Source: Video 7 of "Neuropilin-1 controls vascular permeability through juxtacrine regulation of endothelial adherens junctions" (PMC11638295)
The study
NRP1 is a co-receptor for the growth factor VEGFA and its receptor VEGFR2. The authors delete NRP1 in mice, in endothelial cells only or globally, and test how vessels in different tissues respond to VEGFA.

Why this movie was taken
It is the control of a pair testing how NRP1 relates to one VEGFR2 phosphorylation site, Y949. The mouse is Vegfr2 Y949F/Y949F (site mutated); Nrp1 fl/fl, Cre-negative, so NRP1 is not deleted. The partner movie also lacks endothelial NRP1. Ear dermis of a live, sedated mouse is filmed by single-photon microscopy. Circulating 2000 kDa FITC-dextran is shown in pseudocolour (dark blue low, through purple and red, to yellow high). VEGFA (about 0.1 µl at 100 ng/µl) is injected into the dermis with a fine capillary needle. Single panel; no clock or scale bar is visible, and the frame interval is not given.

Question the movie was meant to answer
How does the distribution of circulating dextran behave after VEGFA injection in Y949F mice that keep NRP1?

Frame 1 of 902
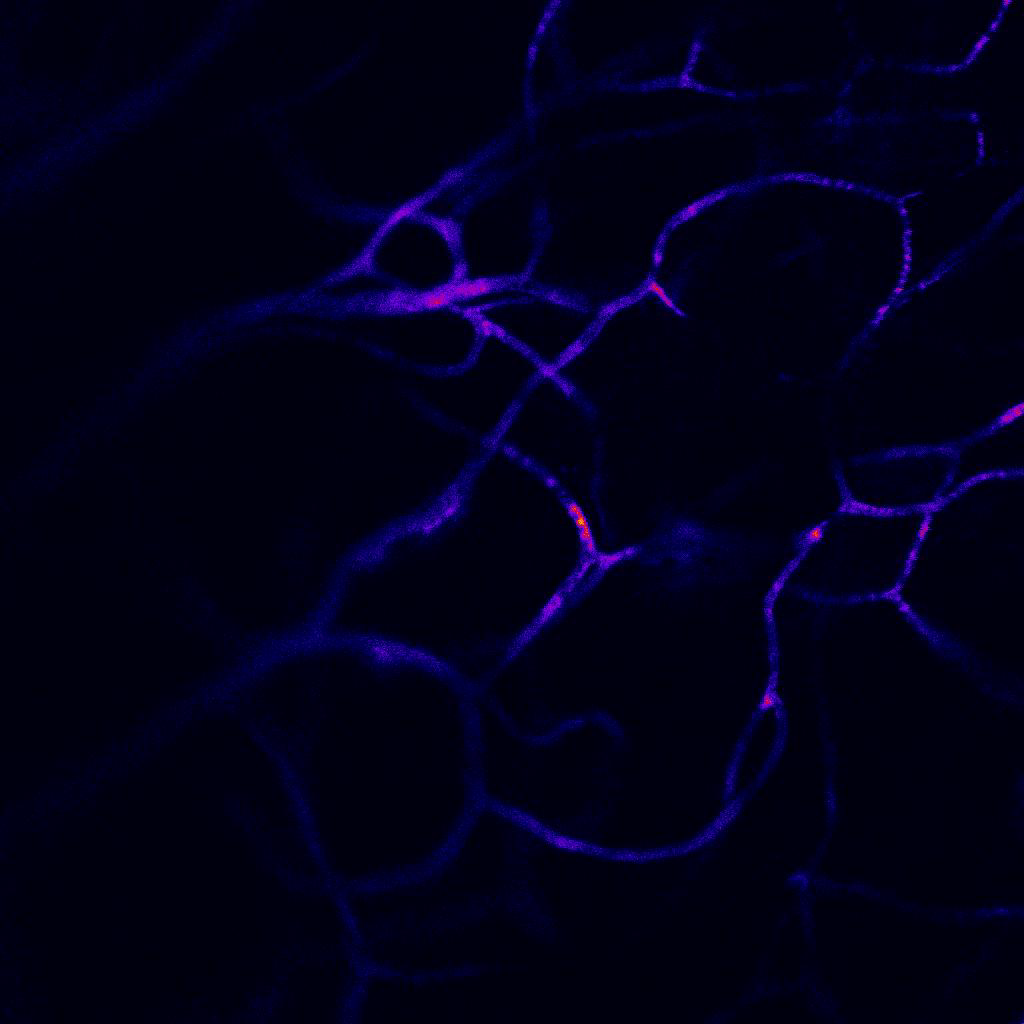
The dermal vessels are holding their plasma in, and this is the baseline against which any VEGFA-induced leak will show. Endothelial cells line a branching network of thin capillaries that join wider vessels, probably venules, and their junctions normally keep very large molecules such as 2000 kDa dextran in the blood. The dextran traces sharp-edged lumens, while most of the dermis between them is dark. Its beaded pattern in the narrowest capillaries probably reflects red cells displacing labelled plasma, and the brightest short stretches are probably plasma-rich segments lying in focus. The wider vessels look dimmer and blurred, most likely because they lie deeper, so brightness does not measure flow or leak here.

In other work, VEGFA activates VEGFR2, and phosphorylated Y949 recruits TSAd, which promotes Src activity, VE-cadherin phosphorylation and loosening of junctions. This receptor cannot be phosphorylated at Y949, which should blunt that route, while NRP1 remains available to bind VEGFA and partner VEGFR2. The injection therefore tests how much leak persists when NRP1 is present.

One faint, diffuse patch beside a capillary branch near the centre could be an out-of-focus vessel or a little dextran already outside; a single frame cannot decide, nor show whether VEGFA has arrived.

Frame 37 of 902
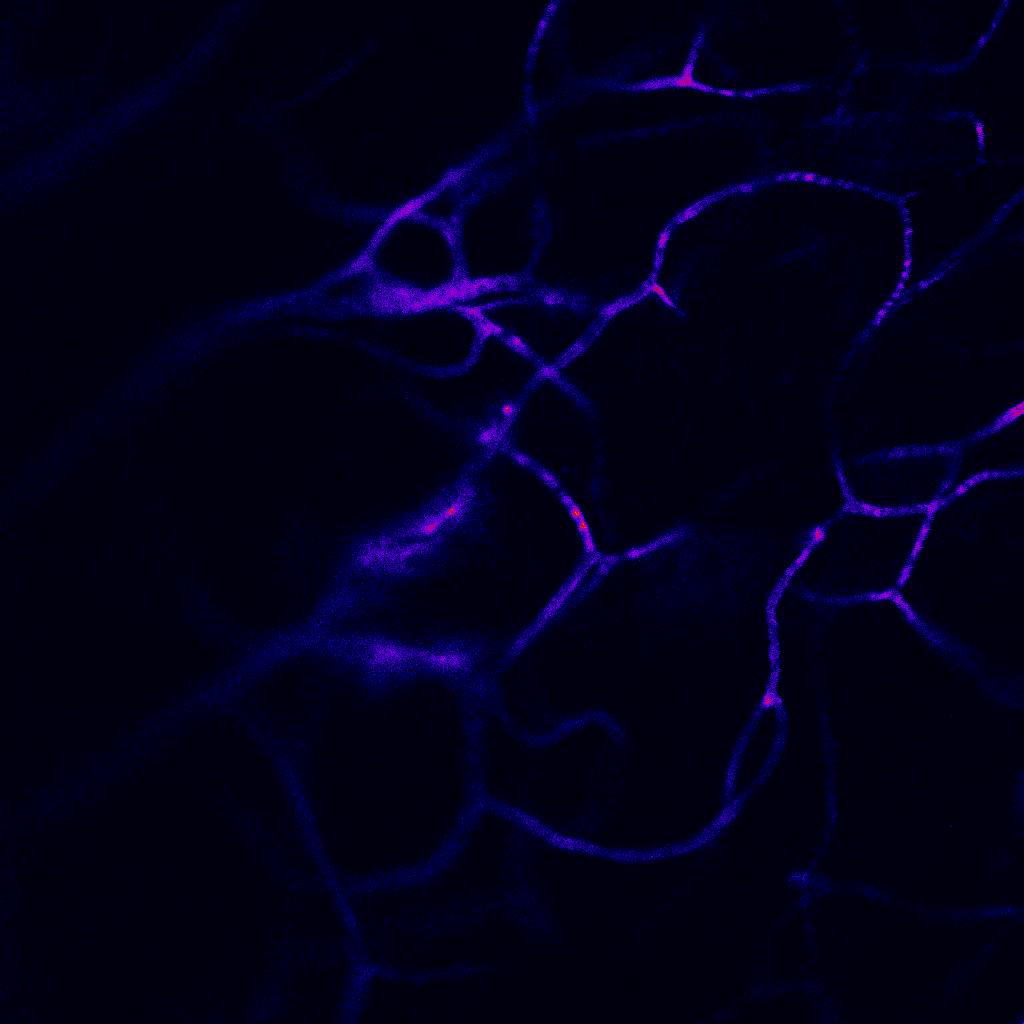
The barrier is probably still holding, because what changes here looks like lumen coming into view rather than dextran spreading outside it. The oblique venule-like vessel left of centre and the top of the loop below it broaden and brighten step by step, but dark streaks run along the inside of the oblique segment. Blood cells leave such streaks within plasma, so most of that signal is probably inside the vessel. Small bright beads also appear where a capillary crosses it.

A slow movement of the tissue through the focal plane fits best. The faint patch from the first note sharpens into a compact bead, then disappears as a capillary branch becomes continuous toward it, so it was probably a vessel passing through focus. Tissue away from the vessels stays dark and the distant capillaries stay sharp, so plasma label has not risen generally.

A little early leak at the capillary crossing cannot be excluded, and slight dilation of the venule is possible. No sign of the injection is visible yet, so nothing here tests VEGFA or the Y949F receptor.

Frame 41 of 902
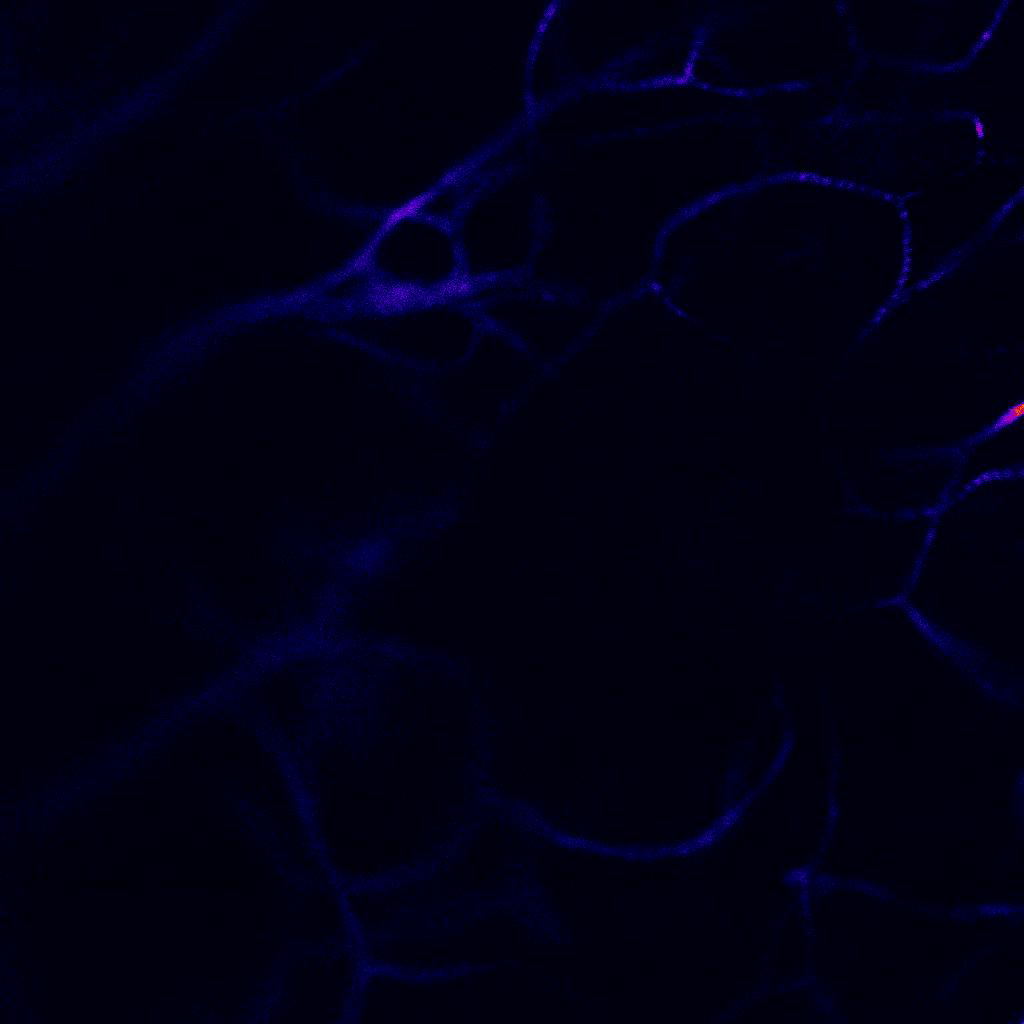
The injected fluid is probably now entering the dermis and swelling it locally, pushing vessels out of the focal plane and perhaps squeezing some capillaries shut. At frame 39 the capillaries around the centre lose their dextran signal first, while the vessels around them stay bright. By frame 41 the dark zone has widened to the oblique venule-like vessel, the loop below it and the near side of the right-hand network. Farther vessels still carry dextran, so plasma label has not been lost generally. The wide vessels above and beyond the upper junction keep much of their signal, as expected if the disturbance is centred lower down.

This is not improved barrier function: a bolus simply hides or compresses the vessels before any leak can be judged. The broadened venule segments fade along with their neighbouring capillaries, as lumen signal would, although a blurred trace lingers beside the oblique vessel. VEGFA has probably just been delivered, and whether Y949F junctions open must be judged once the tissue settles.

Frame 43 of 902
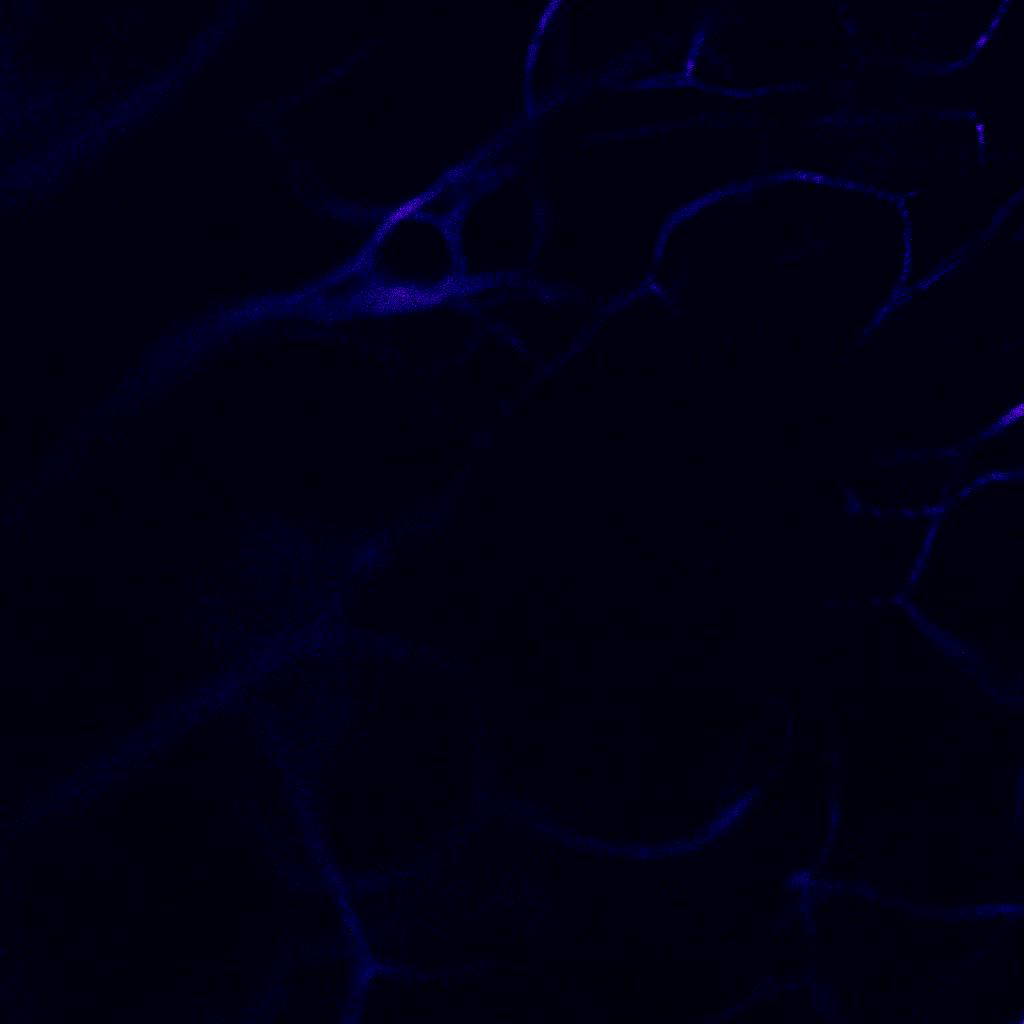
The dermis is probably still being lifted or compressed by the injected fluid, and the effect now extends beyond the centre. The oblique venule-like vessel loses most of its remaining dextran signal, the thin capillary loop under the upper junction nearly disappears, and the lower loop fades along its length. The upper junction keeps its shape and stays comparatively well labelled, so its vessels remain perfused or at least plasma-filled.

Vessels toward the edges dim modestly too, including the bright segment at the right margin, while one short capillary branch near the right-hand network becomes slightly clearer. That mixture fits tissue tilting through the focal plane better than a uniform loss of plasma label, although pressure may also be slowing flow into small capillaries.

A very faint haze lies to the left of the fading oblique vessel. It is probably the blurred vessel itself; escaped dextran is possible, but without a brightening, spreading patch it is not evidence that Y949F junctions have opened.

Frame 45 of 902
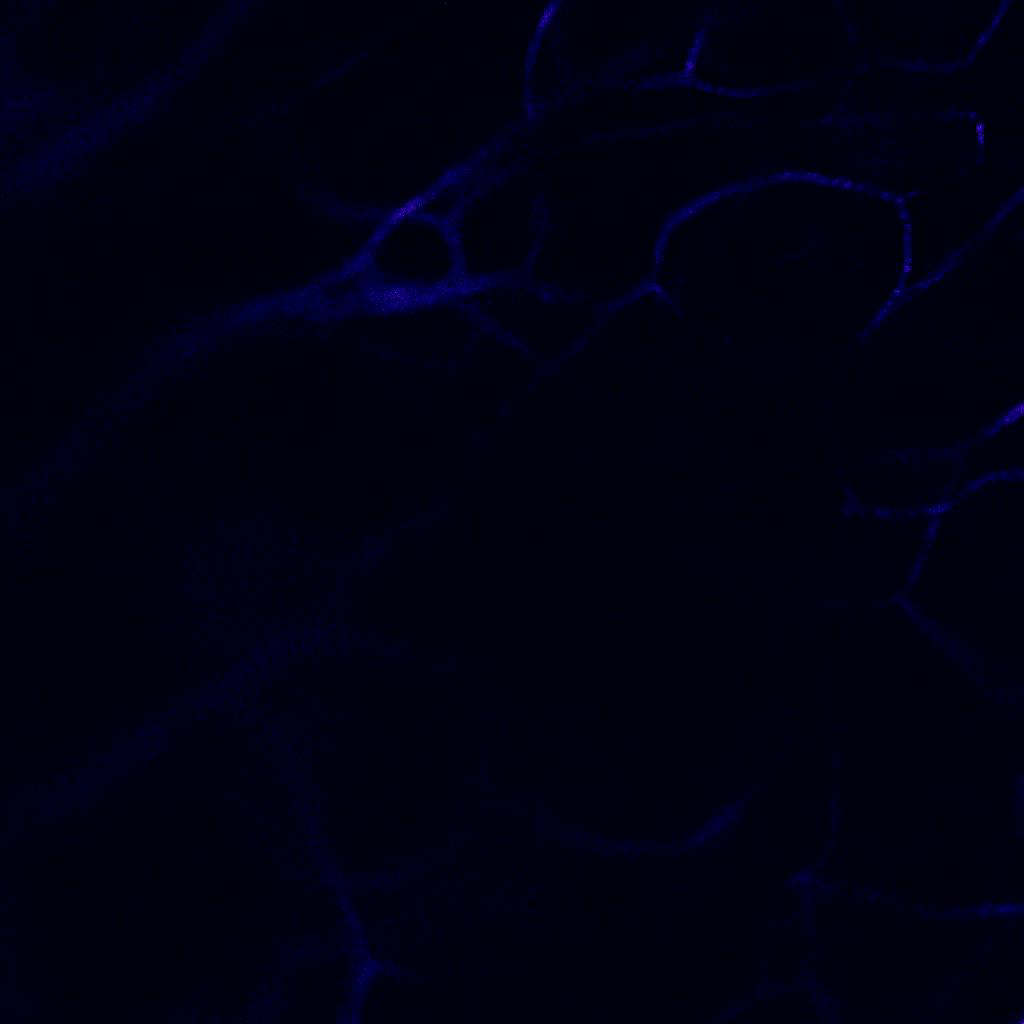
The bolus probably still holds the central dermis out of the focal plane, and its effect now reaches the upper junction, which had stayed well labelled until now. The widened venule-like segment there loses much of its brighter dextran signal while keeping its outline, and the small focus where a capillary crosses the oblique vessel almost disappears. The vessel branch points barely move sideways, so any displacement is mainly in depth; lower blood flow or compression could add to the dimming, but these frames cannot separate them.

The beaded capillaries beyond the upper junction and along the right-hand network still carry dextran, so they remain plasma-filled, and a thin branch below the junction stays traceable rather than collapsing.

The haze left of the oblique vessel neither brightens nor spreads, which weakens leak as its explanation. Nothing yet shows Y949F junctions opening, but with the centre hidden, leak there cannot be excluded.

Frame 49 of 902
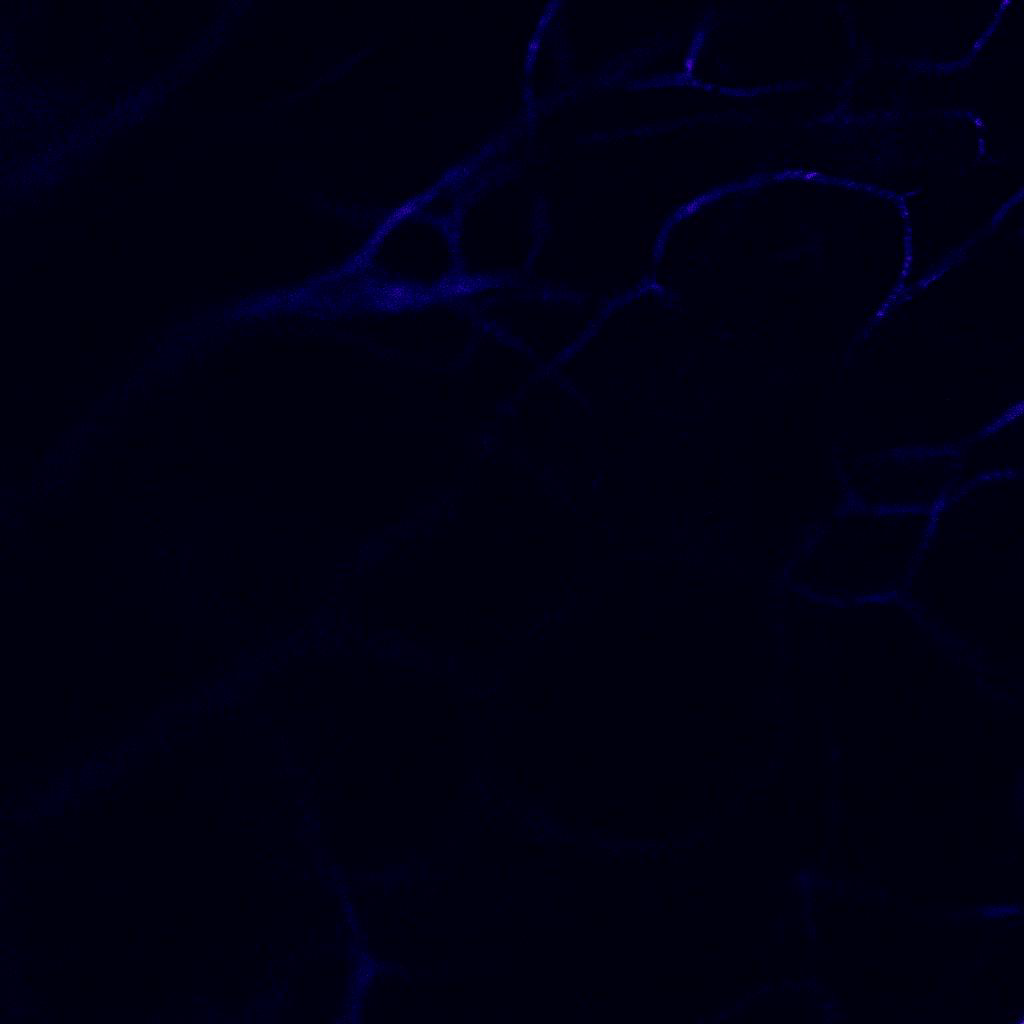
The central dermis is probably beginning to recover from the bolus, and its capillaries turn out to be intact and carrying plasma. After staying dark at first, the near side of the right-hand network returns abruptly, with dextran closing a capillary loop that had been open. The branch below the upper junction also lengthens toward the centre, and faint capillary outlines reappear beyond it. These vessels come back along narrow paths, so they were hidden or squeezed rather than ruptured.

Over the same interval, the lower loop loses its brighter segment, and the lower venule-like vessel and the capillary near the lower right dim further. Opposite changes in neighbouring regions favour tissue tilting or shifting in depth as fluid spreads, although pressure relief could also be letting some capillaries refill.

The haze left of the oblique vessel fades, which further supports blur over escaped dextran. No spreading patch appears around the returning capillaries, so there is still no visible leak from these Y949F vessels, but much of the centre remains too dim to judge.

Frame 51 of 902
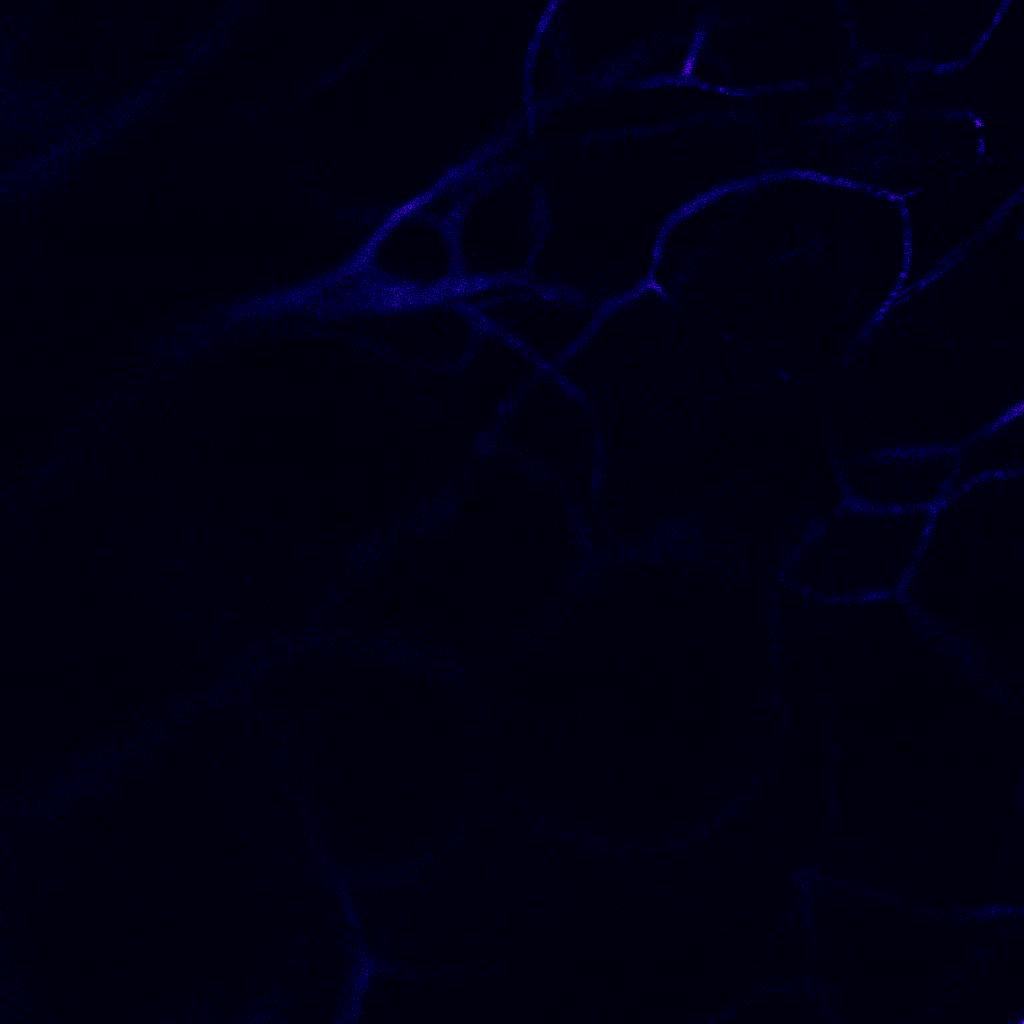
The central dermis is probably still settling after the bolus, and more of its capillaries are returning as plasma-filled tubes. The branch below the upper junction now runs past its crossing with a second capillary and curves down toward the centre. The thin loop under the junction also becomes easier to follow. These segments sharpen in place along narrow paths, which favours a return to the focal plane, though refilling after compression could contribute.

Recovery is uneven: the oblique venule-like vessel stays faint and broken, and the wide vessel leaving the upper junction on its far left dims, as expected if the tissue is still tilting.

A weak, diffuse patch appears near the end of the returning capillary. It lies roughly where the first frame showed a faint patch, so it is probably a blurred vessel reappearing; new leak is possible but would have to brighten and spread. The upper junction and right-hand network show no halo, so leak from these Y949F vessels remains undemonstrated.

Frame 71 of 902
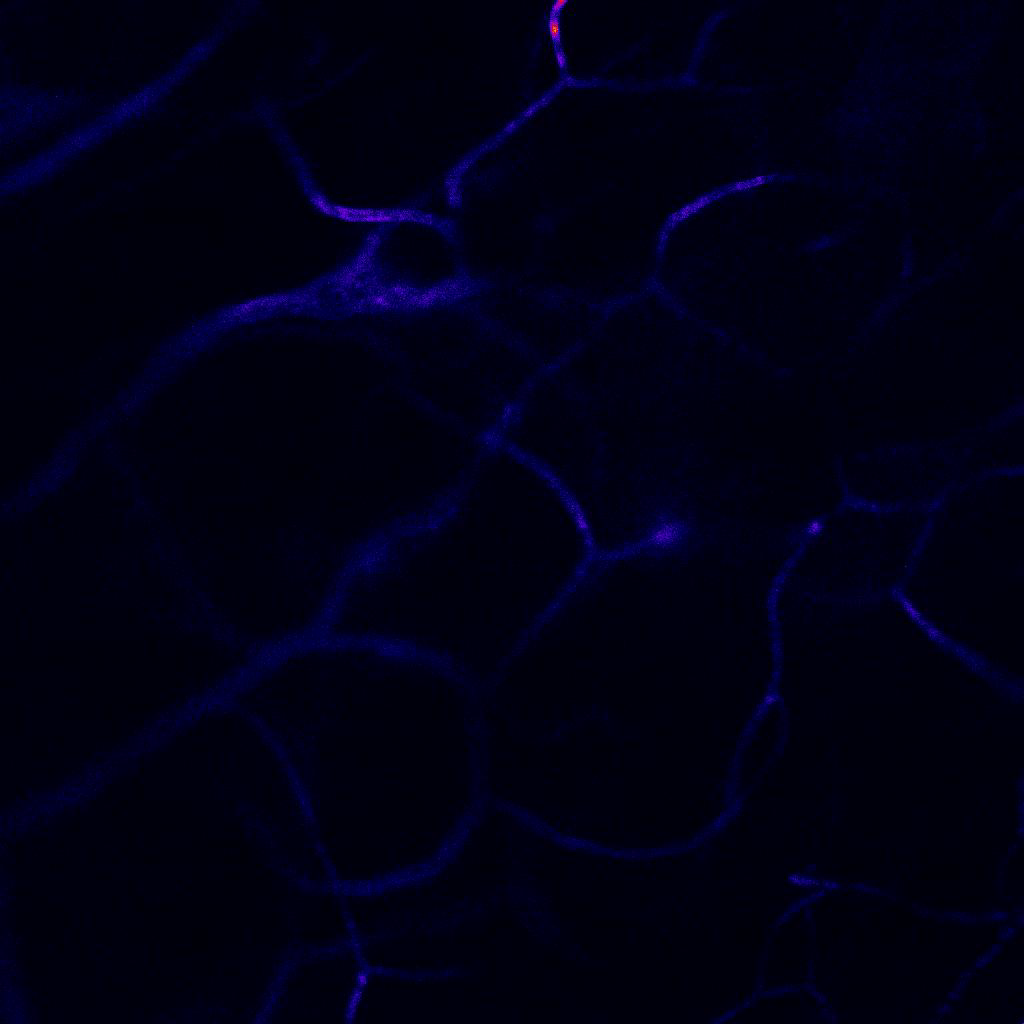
The dermal network is back in view largely intact and still carrying plasma, so the earlier darkness did not come from lasting closure of these vessels. From frame 53 to 65 the centre recovers only slowly, while a capillary leaving the right-hand arch shows changing beads of dextran, consistent with red cells and plasma still passing through. Then, in one step between frames 65 and 67, the oblique venule-like vessel, lower loop and central capillaries sharpen together as the right-hand capillaries fade. This swap is too abrupt and widespread for refilling; refocusing or a sudden tissue shift is more likely.

The plane is now a different one from frame 1. A capillary curving over the upper junction, barely visible at the start, is bright, and the curved branch I called a returning capillary at frame 51 drops out. Frame 1 is therefore an imperfect baseline for judging leak from here on.

A compact fuzzy focus now ends a short central capillary, near the faint patch of frame 1. It barely grows between frames 67 and 71, so a vessel turning in depth is the likelier reading. The upper junction is mottled but has no spreading halo, so leak from these Y949F vessels remains unproven.

